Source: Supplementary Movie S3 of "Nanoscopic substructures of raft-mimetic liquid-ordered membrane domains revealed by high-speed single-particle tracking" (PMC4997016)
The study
The authors track single lipid molecules in artificial bilayers on mica, using interferometric scattering (iSCAT) microscopy, to study how lipids move in membranes where liquid-ordered (Lo, raft-mimetic) and liquid-disordered (Ld) domains coexist. No cells are filmed.

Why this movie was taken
Most of the tracking was done at 50 kHz; this recording was made at a lower speed, 1 kHz, under otherwise identical conditions. The raft-containing membrane is DiPhyPC/DPPC/cholesterol (40:40:20 mol%). A 20 nm gold nanoparticle, attached through streptavidin to a biotinylated saturated probe lipid (biotin-cap-DPPE), appears as a dark, diffraction-limited spot on a background-corrected grey image. Yellow dashed lines are domain boundaries. The trajectory is drawn red when the lipid is in Ld and blue when in Lo; any purple segments are not explained. Single panel; the printed clock runs from 0 to 4350 ms. Scale bar 0.5 µm.

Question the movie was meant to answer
How does the labelled lipid move over time in relation to the domains and their boundaries when sampled at 1 kHz?

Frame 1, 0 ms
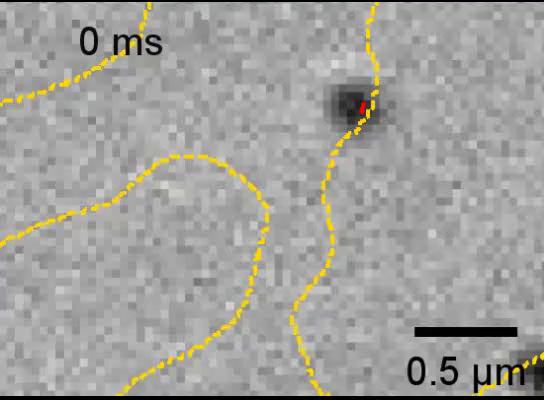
The system is a supported lipid bilayer, with no proteins or cytoskeleton except the streptavidin on the probe, so lipid packing and contact with the mica shape its behaviour. DPPC's straight saturated chains pack with cholesterol into the thicker, ordered Lo phase, while DiPhyPC's methyl-branched chains resist that packing and form the fluid Ld phase. In similar membranes, lipids diffuse more slowly in Lo, and the height mismatch between phases costs energy along their border. The probe, a saturated DPPE, has chains suited to Lo, but its biotin cap and gold-streptavidin load may weaken that preference, and streptavidin could bind more than one lipid.

The experiment asks whether this lipid crosses borders freely, is turned back, or lingers there. At one position per millisecond, a lipid diffusing at about 1 µm²/s would typically move some 60 nm between samples, so brief border encounters could be missed.

At the start, the lipid is assigned to Ld and lies within tens of nanometres of a boundary, its gold spot overlapping the line. The spot's width is optical blur, so overlap alone does not mean straddling. Its side of the line is therefore Ld, and the domain across it is presumably Lo. A second particle lies near another border at the field's edge. One short step cannot yet distinguish trapping from chance proximity.

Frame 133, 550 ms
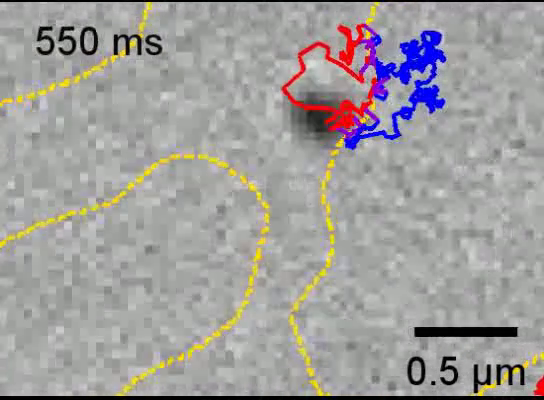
The lipid crosses between phases in both directions, so the border is permeable to this probe, and the domain across it is Lo, as presumed. In the first 90 ms it makes a roughly 0.4 µm loop through Ld and shifts back and forth along the border, ending just inside Lo. The unexplained intermediate segments cluster there, perhaps marking steps that span the line.

It then stays in Lo at the sampled times until at least 455 ms, packing its path into a patch about 0.3-0.4 µm across. The short steps there, against long strides in the Ld loop, fit tighter chain packing by DPPC and cholesterol slowing diffusion. By 550 ms it has returned to the border at another point and re-entered Ld.

The repeated border visits could reflect an energetic preference for the interface, but a random walker starting beside a line also recrosses it often. Small localization or boundary-tracing errors could also create apparent crossings, though not the deep Lo excursion.

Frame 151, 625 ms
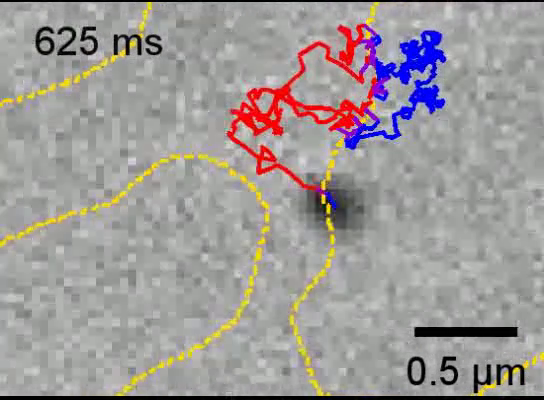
The lipid leaves the border and explores the Ld phase, getting about 0.5 µm from it before returning, so the interface does not hold it for long. Within about 75 ms it crosses the Ld corridor, moves back and forth over a patch roughly 0.25 µm wide, then heads for the border again. In Lo it stayed within a patch of similar size for several times longer, consistent with DiPhyPC's loosely packed, branched chains allowing faster diffusion. The pause in that patch needs no trap, since random walks often revisit the same ground.

Around 615 ms the lipid comes within tens of nanometres of the border on the corridor's other side without a recorded crossing. It then covers about 0.3 µm in 10 ms and, by 625 ms, is just inside the first Lo domain, roughly 0.3 µm along the border from its last exit. Entry is therefore not tied to one spot. A single near miss cannot show reflection, and 1 ms sampling could hide a brief touch.

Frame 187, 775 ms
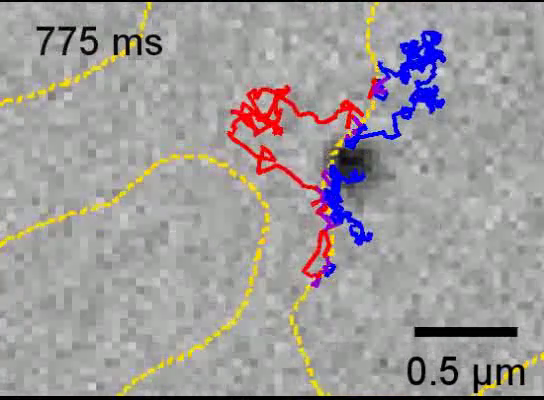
The lipid now stays with the interface, moving along it more than away from it. For 150 ms it ranges over about 0.5-0.6 µm of border yet stays within roughly 0.2 µm of the line. In the first 25 ms it crosses repeatedly in both directions. It then makes a fast run through Ld beside the border, dips briefly into Lo and comes back out. By 700 ms it is in Lo again, where it retraces the border's inner side with two short, slower-looking excursions, ending just inside Lo.

This weakens my earlier remark that the interface does not hold the lipid for long: holding seems to vary between visits. A saturated chain bearing a bulky headgroup load might find the height-mismatched, less well-packed rim favourable. Alternatively, slow diffusion in Lo, combined with some preference for that phase, could keep a random walker close to the line. One pass cannot separate these, and 1 ms sampling probably misses some crossings.

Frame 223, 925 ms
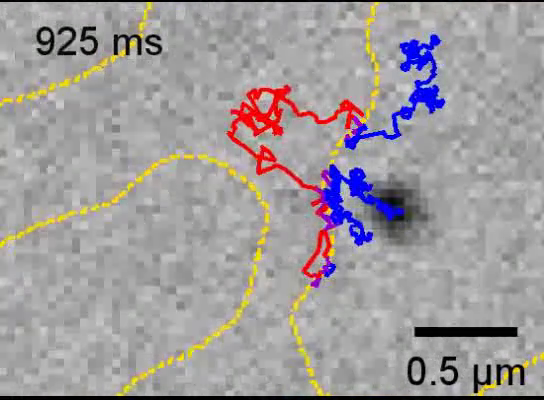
The lipid now leaves the interface for the Lo interior, with no recorded crossing in these 150 ms. For roughly the first 75 ms it retraces a patch only about 0.1 µm wide, some 0.15 µm inside the border. It then drifts deeper, most clearly between 850 and 900 ms, and ends about 0.3 µm from the line, doubling back on its new path.

A net move of about 0.25 µm in 150 ms, against 0.3 µm in 10 ms during one fast Ld run, again fits slow diffusion among DPPC and cholesterol. The departure weakens the idea of strong rim binding and favours the alternative that slow Lo motion kept the lipid near the line.

The compact patch may be chance revisiting. It could also reflect tighter-packed nanoscale regions within Lo, or brief drag from mica contact or multivalent streptavidin. At 1 kHz, one dwell cannot separate these.

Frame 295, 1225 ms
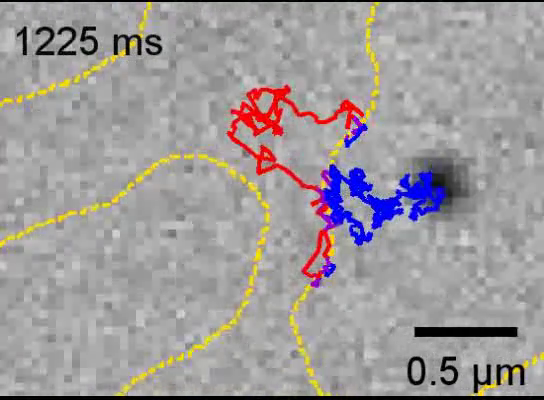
The lipid keeps wandering deeper into Lo, with no recorded crossing for another 300 ms. For about 100 ms it thickens a patch some 0.15 µm wide, at one point turning back toward the border. Between 1025 and 1075 ms it shifts inward, then explores a new patch about 0.2 µm across, ending roughly 0.5 µm from the line. It reached that distance in Ld within 75 ms; here it has taken about 450 ms since leaving the rim, again fitting tight DPPC-cholesterol packing. The older Lo track disappears only because the display drops old positions.

The departure further argues against lasting rim binding. The successive patches make a single fixed mica defect an unlikely sole cause of slow motion, but do not exclude transient pinning, nanoscale packing differences or chance revisiting. The long stay need not mean a strong Lo preference, since slow diffusion alone delays return to the border.

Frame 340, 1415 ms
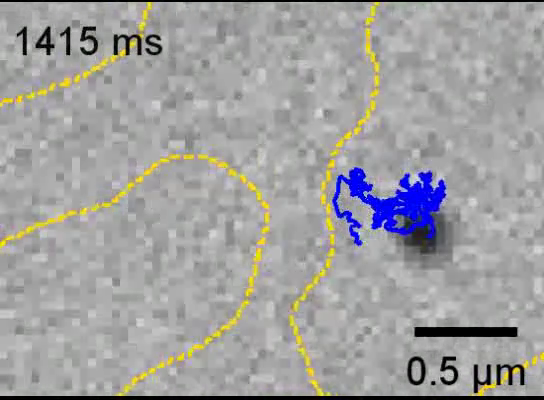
The lipid stays in Lo for another 190 ms, but its inward drift reverses, as expected of a random walk with no steady pull toward the domain interior or the rim. From about 0.5 µm inside, it heads back toward the border, following a fairly smooth arc around 1280 ms and coming within roughly 0.3 µm of the line by 1315 ms. It then turns inward again, retraces its earlier ground, and ends about 0.45 µm from the border with no recorded crossing. It turned well short of the rim, so this is not reflection by the interface.

The return path joins the two earlier patches into one well-visited area. This weakens the idea that they were separate nanoscale compartments with strong barriers, and favours slow diffusion with chance revisiting, though brief pinning remains possible. A net shift of only about 0.25-0.3 µm in 190 ms again fits slow motion among tightly packed DPPC and cholesterol, with heavy backtracking delaying any return to Ld.

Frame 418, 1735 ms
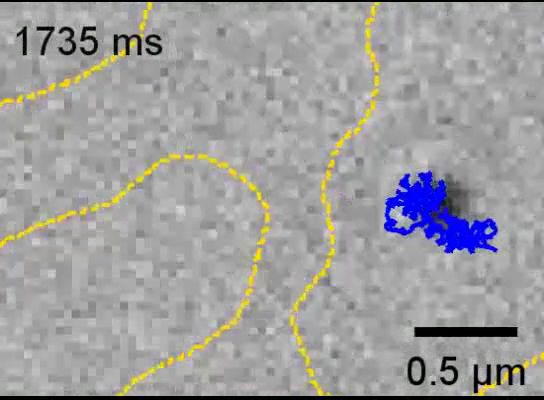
The lipid goes deeper into Lo than before and then turns back, extending its stay there to roughly 960 ms without a recorded crossing. Between about 1515 and 1575 ms it reaches some 0.8 µm from the border where it entered. It then backs up to the edge of its older ground by 1630 ms, revisits the new area by 1685 ms and is beside the older patch again at 1735 ms, about 0.55-0.6 µm inside. Despite all this motion, its net shift is only about 0.2 µm in 320 ms, as slow diffusion with heavy backtracking predicts.

The path now has two dense lobes joined by a narrow neck. This slightly revives the idea of nanoscale packing compartments, but the repeated passages show that any barrier is leaky, and a random walk also makes such clusters. Continued mobility over new ground argues against lasting immobilization by mica or multivalent streptavidin. The turn-back happens far from any marked border, so the interface did not cause it.

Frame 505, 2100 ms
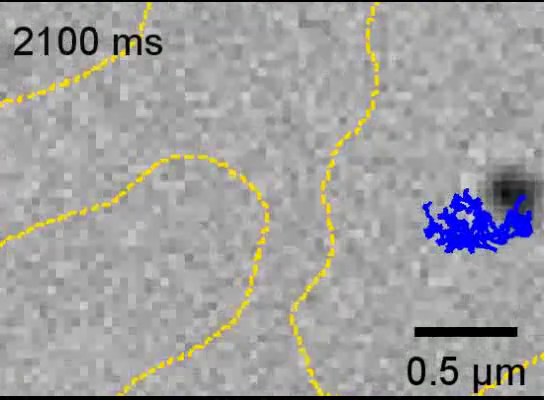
The lipid continues its slow walk through the Lo interior and reaches its deepest point yet, about 0.9 µm from the border where it entered, with no recorded crossing for about 1.3 s. By 1800 ms it has moved onto new ground beside the second lobe, and by 1860 ms it has rejoined that lobe, widening it. Around 1915 ms it leaves the lobe's far side, then backtracks within a new patch about 0.15 µm wide until a short excursion near 2100 ms.

The net shift is roughly 0.3 µm in 365 ms. Averaged over many short displacements since 800 ms, the gold's motion gives a diffusion coefficient near 0.1 µm²/s (0.08-0.1), steady from 8 to 33 ms intervals and plausible for tightly packed DPPC and cholesterol. The widened lobe blurs the earlier two-lobe shape and weakens the case for fixed compartments, though the new patch again permits brief pinning or chance revisiting. The long stay now partly reflects distance: the lipid stays about 0.6 µm or more from every marked border in view, including one beyond its deepest point, so the interface is not shaping this motion.

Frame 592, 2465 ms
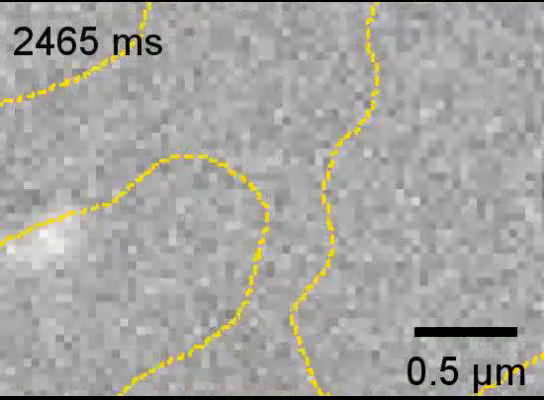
The lipid wanders out of view while still assigned to Lo, so this observed stay of about 1.6 s ends without a recorded exit, and its true length is unknown. After 2100 ms it first turns partly back toward the border, reaching new ground about 0.65 µm from the line by 2160 ms. It then reverses and fills a patch about 0.25 µm wide, and by 2400 ms its spot is only a sliver at the field's edge. By about 2410 ms the spot is gone, and its track is cleared by 2440 ms. The loss is best explained by diffusion past the edge, not by detachment of the gold.

The net shift is only about 0.2 µm in 300 ms, again fitting slow, backtracking diffusion in packed DPPC and cholesterol. A chain of dense patches linked by narrow necks keeps transient confinement possible without establishing it.

An untracked object enters at the far side of the field around 2460 ms, first dark and then bright as it overlaps another border. In iSCAT, contrast depends strongly on a particle's height (PMC11544927), so this is probably a scatterer moving in the water just above the membrane, not a lipid held at that interface.

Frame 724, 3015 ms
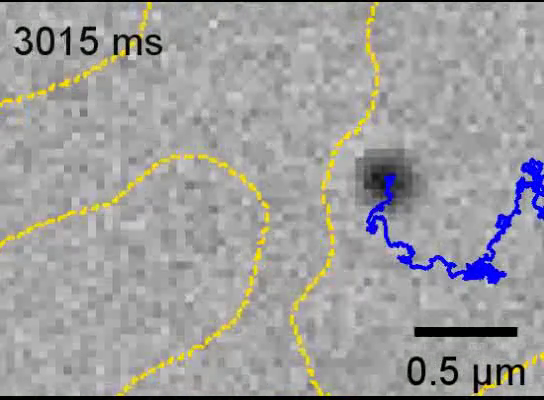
A lipid is back in view at the edge by about 2475-2485 ms, some 70 ms after the tracked lipid left at nearly the same place, and it is still assigned to Lo. At 0.1 µm²/s, Lo diffusion would carry it only about 0.17 µm in that gap, so it is very probably the same molecule, which supports diffusion out of view over detachment. The gap still leaves identity unproven.

It moves about 0.5 µm inward by 2735 ms, fills a patch some 0.2 µm wide for roughly 100 ms, then makes a thin, extended run toward the border. It comes within about 0.2 µm of the line, turns, and moves roughly parallel to it, ending about 0.2 µm inside Lo with no recorded crossing.

The net shift of about 0.7 µm in 465 ms, with less backtracking than before, shows how variable Lo motion can be. One fluid phase allows this by chance, though brief pinning or uneven packing could contribute. The turn need not involve the rim.

Until about 2600 ms the untracked object keeps crossing both phases, jumping up to about 0.8 µm in 8 ms and switching between dark and bright. That is several times faster than the tracked lipid even in Ld and ignores the borders, as expected of a scatterer diffusing in the water above the bilayer rather than a second lipid in it.

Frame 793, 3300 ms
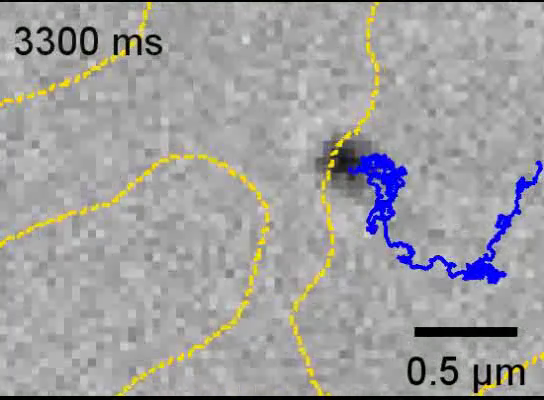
The lipid drifts through the outer part of the Lo domain toward the border, but is never recorded crossing it. It first doubles back over its fresh path by 3060 ms, then works toward the line, reaching about 0.1 µm from it by 3160 ms. It retreats to roughly 0.3 µm by 3250 ms, thickening the patch, and then covers about 0.25 µm in 50 ms to end less than 0.1 µm inside Lo. The gold spot overlaps the line there, but blur alone can cause that.

The 3160 ms turn need not be reflection: at the roughly 0.1 µm²/s estimated earlier, steps are only about 20 nm per ms, so the lipid probably turned several steps short, and a hidden crossing is less likely than in Ld. A net shift of about 0.2 µm in 285 ms, with heavy backtracking, again fits slow diffusion among packed DPPC and cholesterol. The second approach to the rim could be interfacial preference or chance; the next steps may help tell.

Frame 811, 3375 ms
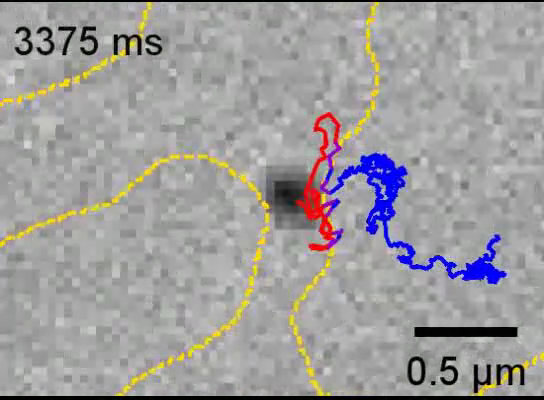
The lipid finally leaves Lo, ending this second observed stay in that phase, and speeds up as it enters Ld. It barely moves in the first 15 ms, then reaches the border, slides along it and by 3335 ms is looping through Ld. By 3370 ms it has swept about 0.6 µm along the interface, with two dips only some 60 nm into Lo. This abrupt change fits release from packed DPPC and cholesterol into loose, branched DiPhyPC. The intermediate segments again lie on crossing steps, supporting the idea that they mark line-spanning moves.

The quick returns could mean resistance to re-entry, or a rim preference. However, such shallow dips are also within reach of chance recrossing and boundary-tracing error. By 3375 ms the lipid has left the line and lies about 0.15 µm from the opposite Lo domain, so any rim attraction was brief. At this speed, 1 kHz sampling may hide further crossings.

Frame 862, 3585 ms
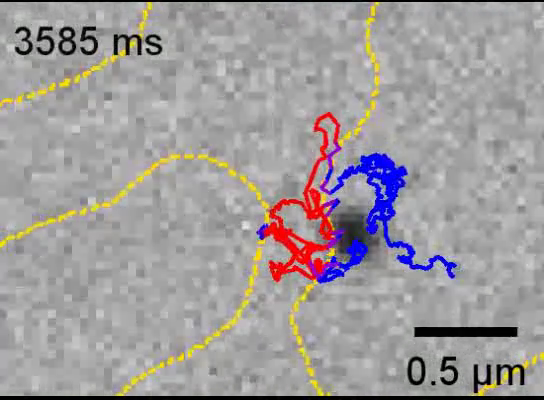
The lipid shuttles across the narrow Ld corridor and touches both Lo domains, then settles back into the one it came from. By about 3385 ms it reaches the opposite border, still assigned to Ld, swings back to within about 0.1 µm of the first border by 3400 ms, and returns to the opposite one by 3410 ms. Over the next 40 ms it adds only a knot of track some 50-60 nm wide, including its first recorded dip into that second domain, so that border is permeable too.

At 0.1 µm²/s, Lo diffusion alone would typically carry it about 0.13 µm in that time, yet the gold scatters only some 20 nm about its mean position. The tight knot therefore modestly revives brief rim holding or pinning, though one event could be chance.

From 3450 ms it strides back and forth through loosely packed DiPhyPC and dips into the first Lo domain near 3480 ms. By 3520 ms it is inside again, and its steps shorten as it drifts to roughly 0.1-0.15 µm from the line by 3585 ms.

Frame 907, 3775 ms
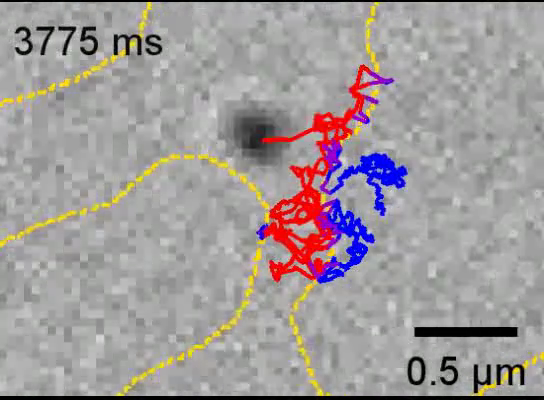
The lipid switches back to fast motion when it re-enters Ld. Until about 3620 ms it stays in Lo, working back along the border within roughly 0.2 µm of it in short, overlapping steps. It then swings some 0.1 µm out into the corridor near 3633 ms, is back in Lo by 3642 ms and leaves for good by about 3660 ms, so its final exit takes two attempts. By 3670 ms it is at the opposite border, within about 50 nm but with no recorded crossing, and by 3685 ms it has returned. Because the same probe changes pace at the border again, multivalent streptavidin alone is an unlikely cause of the slow motion; DPPC-cholesterol packing fits better.

By 3745 ms it has run some 0.6-0.7 µm along the interface through Ld, with a knot of line-spanning segments and dips reaching at most about 80 nm into Lo. Repeated shallow returns modestly support rim preference or resistance to re-entry, but chance recrossing would look similar, and the drawn line may miss small fluctuations of the real border. By 3775 ms long steps through DiPhyPC have taken it about 0.4 µm from that border, so any attraction is again brief.

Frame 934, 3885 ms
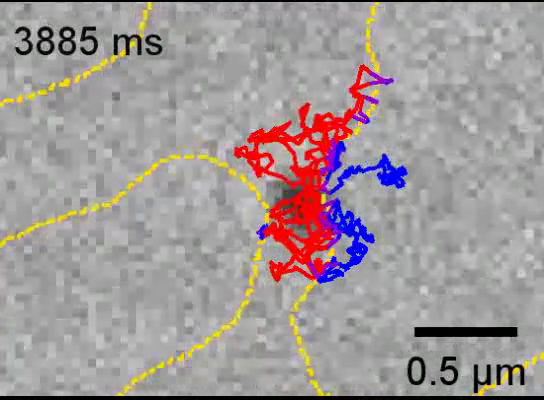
The lipid stays in fast motion, shuttling within the Ld corridor and repeatedly meeting its sides without settling in either Lo domain. By 3795 ms it has returned about 0.35 µm to the first Lo border and added a dip of only some 50 nm. By 3820 ms it is back across the corridor. That return, taken alone, gives a crude estimate of 1-2 µm²/s, roughly tenfold above the Lo estimate and consistent with loosely packed DiPhyPC.

Around 3835 ms it comes within roughly 0.1 µm of the opposite domain and turns, with no recorded crossing. It is beside the first border again by 3870 ms, then fills the corridor's neck with long, overlapping strides by 3885 ms.

Its return to the same stretch of border might suggest a favoured rim, but the neck is only about 0.3 µm wide, so a free lipid should meet a side every few tens of milliseconds. Resistance to Lo entry remains possible; 1 kHz sampling could hide brief entries.

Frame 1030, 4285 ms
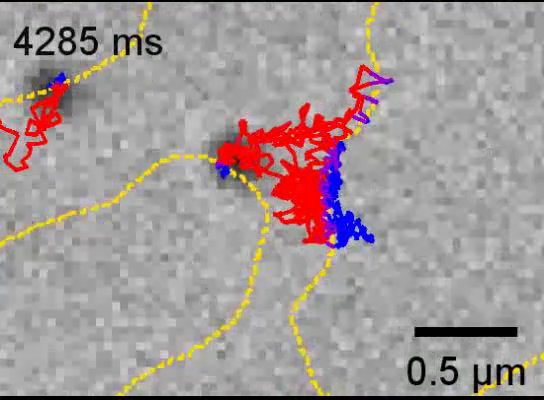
The lipid keeps shuttling across the Ld neck, then slows at the second Lo domain's rim. From about 3895 to 3945 ms it repeatedly enters the first Lo domain, filling a strip mostly within 0.1 µm of the border. It crosses to the other side by 3970 ms, and makes shallow dips into the first domain again near 4015-4050 ms, so neither side bars entry outright. From about 4070 to 4115 ms its spot barely moves, about 0.1 µm off the second domain while still assigned to Ld.

After touching the first border near 4140 ms it sweeps about 0.5 µm through Ld between 4150 and 4170 ms. It then stays beside the second domain for about 115 ms, mostly in Ld and ranging over a patch about 0.2 µm wide, with a dip of only some 50 nm into Lo. Its displacements there correspond to only 0.07-0.15 µm²/s, close to its Lo pace, against about 1 µm²/s for its recent free Ld motion.

A second tracked lipid enters in Ld by about 4000 ms, comes within 0.1 µm of a third domain's border by 4025-4045 ms, meets it by about 4085 ms and stays beside it until 4285 ms, with shallow Lo dips. Free Ld diffusion would typically carry it over 0.8 µm in 200 ms, so this qualifies my view that rim attraction is brief. Height mismatch may favour the loaded probe at the edge, but local mica pinning or multivalent streptavidin remains possible.

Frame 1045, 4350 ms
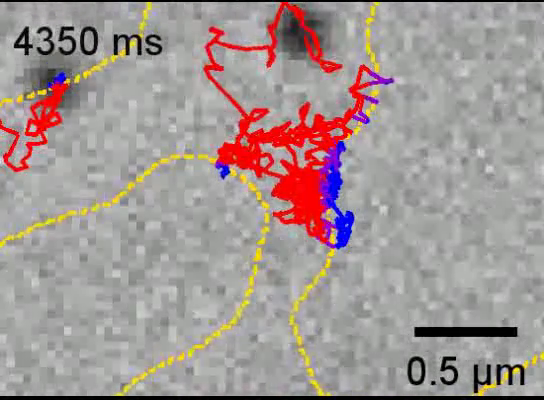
The main lipid escapes the second Lo domain's rim and runs freely through open Ld, so holding there was again temporary. By 4300 ms it has moved nearly 0.5 µm away, and it then sweeps through new Ld ground in long, open strides. This abrupt release argues against lasting immobilization by mica or streptavidin. Near 4345 ms it comes within about 0.15 µm of the first Lo border and turns back, moving some 0.2-0.25 µm in 5 ms. At Ld speed this is not clear evidence of reflection, and 1 kHz sampling could hide a touch.

The second lipid stays beside the third domain's border, its gold spot shifting only slightly. Free Ld diffusion would typically carry it about 0.5 µm in 65 ms, so rim attraction or local pinning remains likely there.

Overall, the movie shows slow Lo motion, fast Ld motion and two-way crossing. Rim stays vary from brief touches to a few hundred milliseconds, but their cause remains unresolved.

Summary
In this supported bilayer, DPPC and cholesterol pack into ordered Lo domains and branched DiPhyPC keeps Ld fluid, so the probe's pace depends on the phase it occupies. It crosses between Ld and Lo within the first 90 ms, makes Lo and Ld excursions, and works along the border from 625 to 775 ms. It then wanders slowly through Lo, about 0.9 µm deep by 2000 ms, and leaves view near 2410 ms. A lipid, very probably the same one, reappears in Lo at the same edge about 70 ms later and exits between about 3315 and 3335 ms. From then on it mostly shuttles fast through the Ld corridor, recrossing the first border and dipping into a second Lo domain, with one slower Lo stay from about 3515 to 3620 ms. Averaged displacements give about 0.1 µm²/s in Lo and roughly 1-1.5 µm²/s in free Ld runs. This is a tenfold gap, against about sevenfold reported for a fluorescent DPPC in DPPC/DOPC/cholesterol vesicles (PMC7366691). It lingers about 115 ms at the second domain's rim and by 4350 ms runs through open Ld, while a second lipid stays beside another border.

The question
At 1 kHz, the lipid moves slowly and compactly in Lo, fast and openly in Ld, and crosses borders in both directions. It often lingers near a border but later leaves, so the interface is neither a closed barrier nor a permanent trap. The movie answers this descriptive question clearly: 925 ms shows crossings followed by slow Lo motion, 3585 ms contact with two Lo domains, and 4350 ms repeated shallow crossings and fast Ld motion. It answers only partly whether borders attract, reflect or pin lipids. Few molecules, recrossing by chance, uncertain boundary lines and encounters shorter than 1 ms leave the mechanism open.

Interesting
1. Rim stays vary: a second lipid remains beside one border from about 4060 to 4350 ms, much longer than free Ld diffusion predicts. The main lipid also slows to a near-Lo pace (0.07-0.15 µm²/s) at another rim from about 4170 to 4285 ms, although mostly assigned to Ld. This could mean interfacial attraction, mica pinning, multivalent streptavidin or a misplaced boundary line. Confidence that they are held is moderate; the cause is unknown. Compare many lipids, monovalent streptavidin, and lipid mixtures with less height mismatch.

2. Lo paths form dense patches joined by narrow necks. These could be nanoscale packing differences or transient pinning, but random walks also cluster, so confidence is low. Map whether different lipids slow at the same places, compare with simulated walks, and vary temperature or cholesterol.

3. During fast Ld phases, most Lo entries stay within 0.1 µm of the border. Resistance to entry is possible, but slow Lo diffusion alone favours quick returns; confidence is low. Compare crossing rates at 50 kHz with two-phase simulations, and use smaller labels to test the gold's influence.

